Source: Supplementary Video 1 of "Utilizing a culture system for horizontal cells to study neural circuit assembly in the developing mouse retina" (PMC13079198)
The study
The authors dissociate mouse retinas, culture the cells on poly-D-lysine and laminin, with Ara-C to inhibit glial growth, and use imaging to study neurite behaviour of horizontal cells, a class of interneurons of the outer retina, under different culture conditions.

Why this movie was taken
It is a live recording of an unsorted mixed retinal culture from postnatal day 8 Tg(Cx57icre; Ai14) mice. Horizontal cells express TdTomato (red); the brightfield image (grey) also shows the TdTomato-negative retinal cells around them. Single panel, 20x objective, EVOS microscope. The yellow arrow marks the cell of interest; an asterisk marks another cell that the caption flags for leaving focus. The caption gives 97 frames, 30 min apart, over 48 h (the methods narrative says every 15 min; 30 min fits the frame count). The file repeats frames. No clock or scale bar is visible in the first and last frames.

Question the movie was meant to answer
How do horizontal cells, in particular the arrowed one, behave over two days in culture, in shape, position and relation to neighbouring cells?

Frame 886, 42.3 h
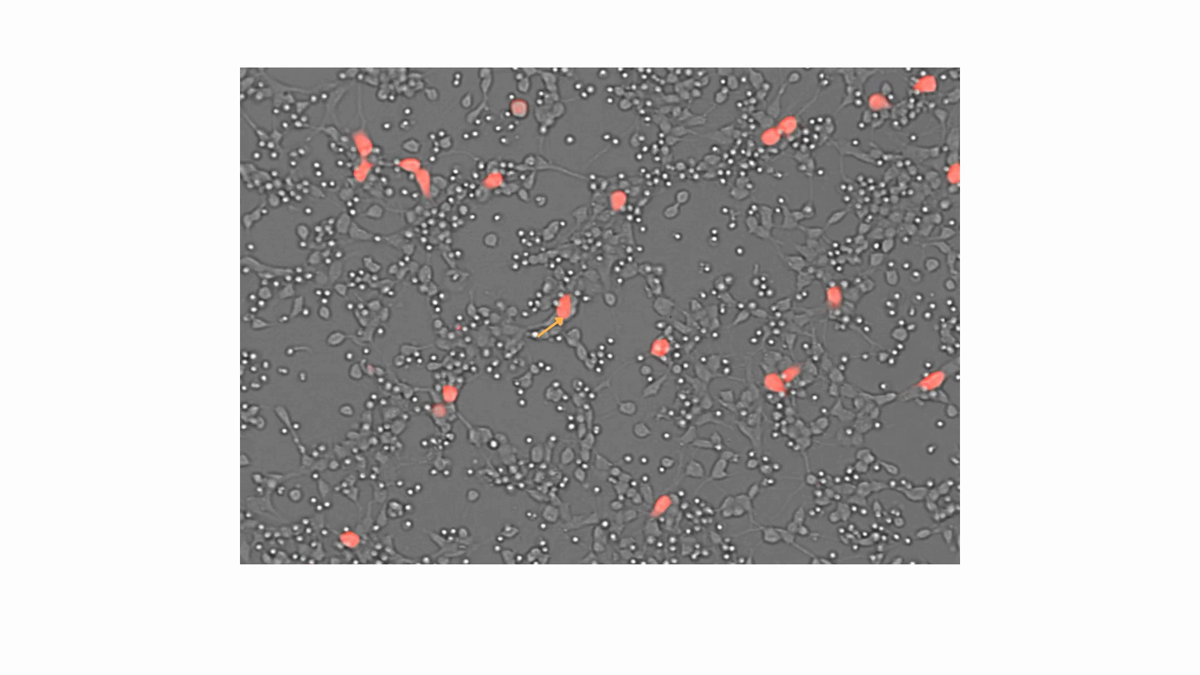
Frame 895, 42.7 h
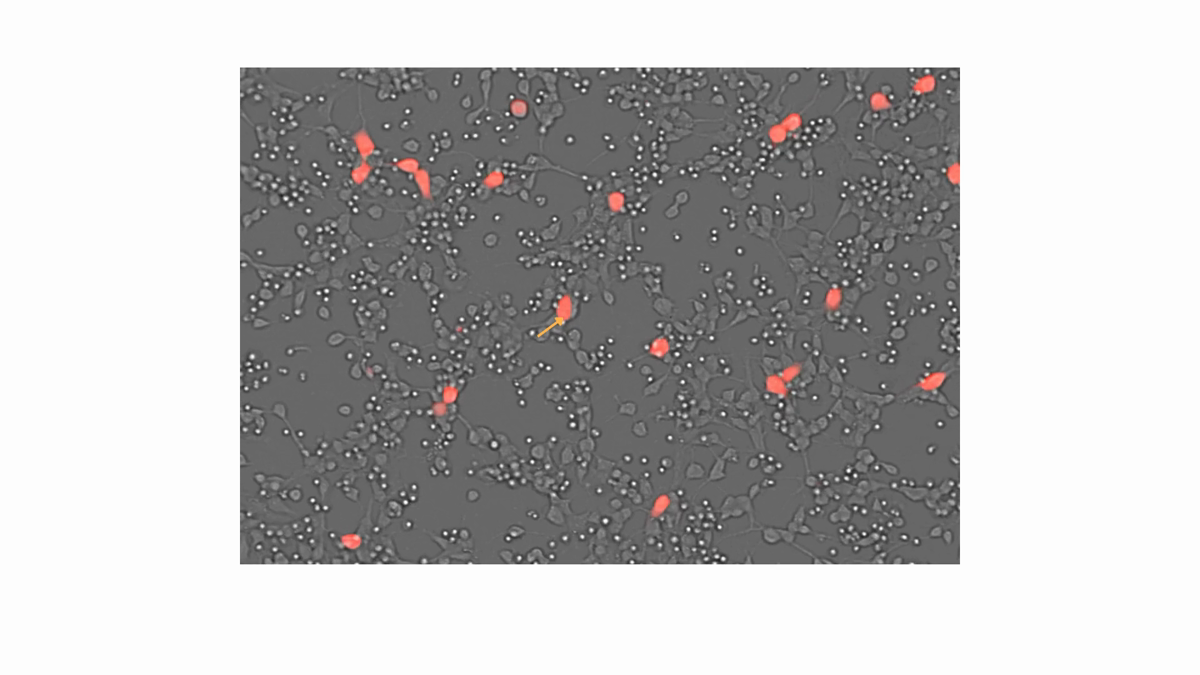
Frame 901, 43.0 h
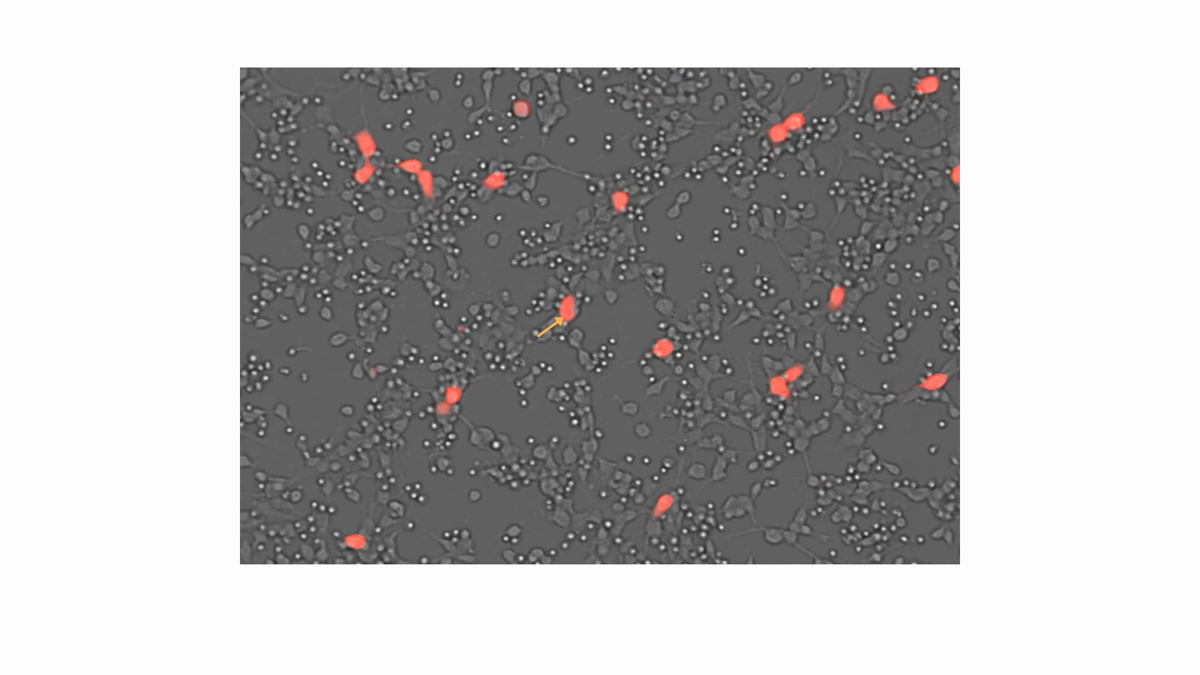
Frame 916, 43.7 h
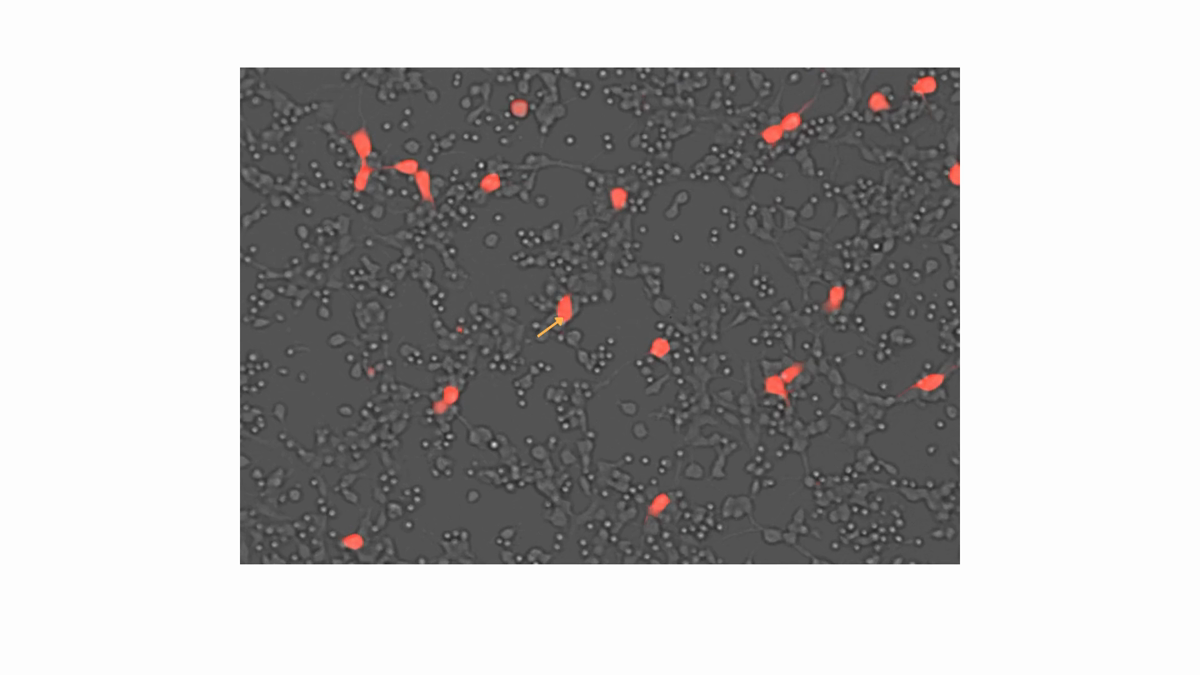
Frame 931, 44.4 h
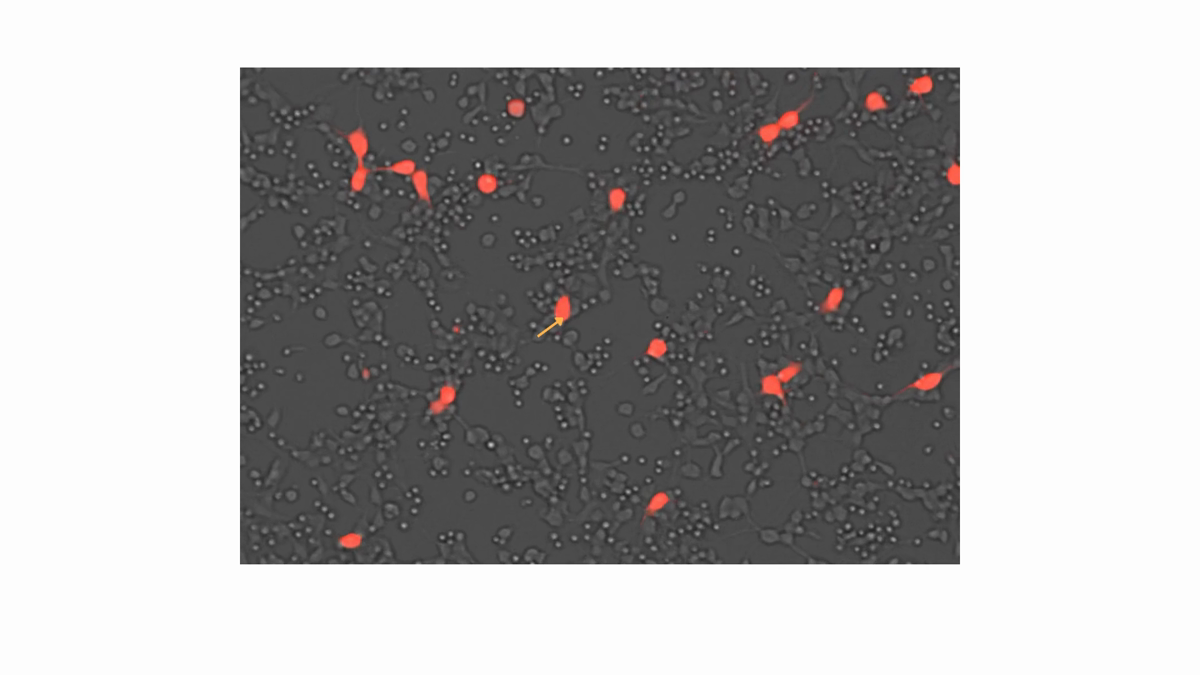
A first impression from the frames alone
A horizontal cell appears to change partners: it leaves the soma it abutted and draws toward a neighbouring pair along a labelled strand. Seen: two packed TdTomato-positive somata elongate from about 38 h. One tapers into a strand toward the outer pair from about 40 h. By 45.9-48 h that inner body sits closer to the outer pair and apart from its former partner, so four cells form a zig-zag chain. The strand is present before the separation, so it is not simply a tether left by that split, and the order suggests tension along a new link overcoming an older soma-soma contact. Inference: horizontal cells could rearrange contacts by competing traction, which static images of clustered cells would miss. The notes describe the pieces but not the exchange of partners.

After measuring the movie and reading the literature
A retinal cell slides from neighbour to neighbour
In a dish, one retinal horizontal cell that had sat against another for over a day crept along a thin process towards a different pair and came apart from its old neighbour, except for a faint thread, moving faster as they separated; this was seen once.

What moves the cell is untested: strand cutting, force measurement and assigning the strand to a cell cannot be done on this file. What is seen is one event, in one quartet of horizontal cells.

Two labelled cells, the inner pair, meet at about 8.5-11 h and stay packed for over thirty hours. From about 20-23 h brightfield shows a thin process between them and the outer pair. The upper inner cell tapers into it and moves 36 px, about two cell diameters, along it. The label bridging the old partners, scaled to soma brightness, falls from 0.83 at 43.8 h to 0.32 at 45.0 h and 0.11 at the end. Over that time the moving cell goes from about 1.1 to 4.2 px/h. Its trailing edge and soma core give the same jump, so the brightening strand does not create it.

The share of each cell complicates the reader's account. Before 38 h the nearest outer cell supplied about half of the approach, while the inner cell slid over its partner at constant spacing; after 38 h the inner cell made all of it and the outer cell backed off slightly. The split itself was begun by the old partner, which gave 6.2 of the first 8.3 px; the moving cell gave 10.8 of the next 14.2. The old partner did not recoil, and a faint thread remains.

Traction on a link against an adhesive brake fits the order and the burst. Ordinary soma translocation fits nearly as well: a Video 2 cell shifts about 48 px along a process seen earlier in brightfield, in a burst, with no packed labelled partner to break from. Full exchange occurs in 0 of 1 other movie, and 2 of 2 other pairs that met in Video 1 stayed together.

The paper reports neurite growth and contacts; the passages read and Figures 1-5 do not describe soma movement or change of neighbour, and Figure 2 crops other cells. In locust cultures neurite tension is known to draw cell bodies into clusters, and bursts of soma translocation are well described. What remains new is a single mouse horizontal cell leaving one same-type neighbour for another. Next: the same tracking in original channels over many fields, sparse two-colour label for the strand, and cutting it. Hours are approximate, because the file holds 112 pictures rather than 97.

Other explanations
1. Ordinary soma translocation into the cell's own process, the outer pair lying on its path (about 35%). For: burst of speed; a Video 2 cell tapers into a process already seen in brightfield and its y position goes from 242.9 to 227.4 px in 30 file frames (about 1.4 h) after a near-still period, without a packed labelled partner (position jitter there is about 4 px, and an unlabelled cell lay between it and its neighbour). Against: strand ends at the outer pair, and OL shows a labelled corner facing it. Not separable from the best explanation here.
2. Withdrawal of IL, or mutual repulsion, opens the contact and frees IU (about 15%). For: IL starts the split, along its own opposite taper. Against: IU was already approaching OL at 33-38 h, with IL moving only 1.2 px apart.
3. Carriage by unlabelled neighbours on and around the strand (about 4%). Against: nearby tiles have only 0-0.5 px net residual, but individual neighbours were not tracked.
4. Artefact of drift, gain or identity swap (under 1%).

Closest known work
Nearest: PMC3904852 (opened), locust ganglion neurons in culture: tension along neurites, against substrate adhesion, drives migration of cell bodies into clusters. Same: somata moved along neurite links. Differs: insect; passages read describe merging, not a soma leaving a packed same-type partner. Left as new: one mouse horizontal cell doing the latter.
PMC11790904 (opened): leading-process extension raises membrane tension and triggers bursts of soma translocation in olfactory interneurons. Same: soma bursts along a process. Differs: cell type, no partner exchange.
PMC11440617 (opened): starburst cells exclude homotypic somata; cites transient tiling of mouse horizontal cells. Opposite direction, in tissue.
PMC10441513 (opened): preprint with near-identical abstract; search words matched only its reference list.
PMC7490296 (not opened; abstract): review of saltatory migration.
PMC2717249 (attempted, not in the open collection): cited by PMC3904852 for neurite tension.

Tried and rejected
- Inner soma still, only outer moves off (reader's refutation): rejected, IU moves 36 px.
- My earlier claim that the outer pair hardly moved: withdrawn, OL supplied about half of the approach before 38 h.
- Speed-up as an effect of the brightening strand on the centroid: tested and rejected.
- Strand as a tether left by the split: rejected, it lies on the other side and is there about 20 h earlier.
- Dating the strand by red signal: abandoned, gain shifts.
- Complete loss of the old contact: not supported.
- Recoil of IL: looked for, not found.
- Video 2 lower pair: replacement follows death-like blebbing, not a match. Two misplaced Video 2 crops not used.

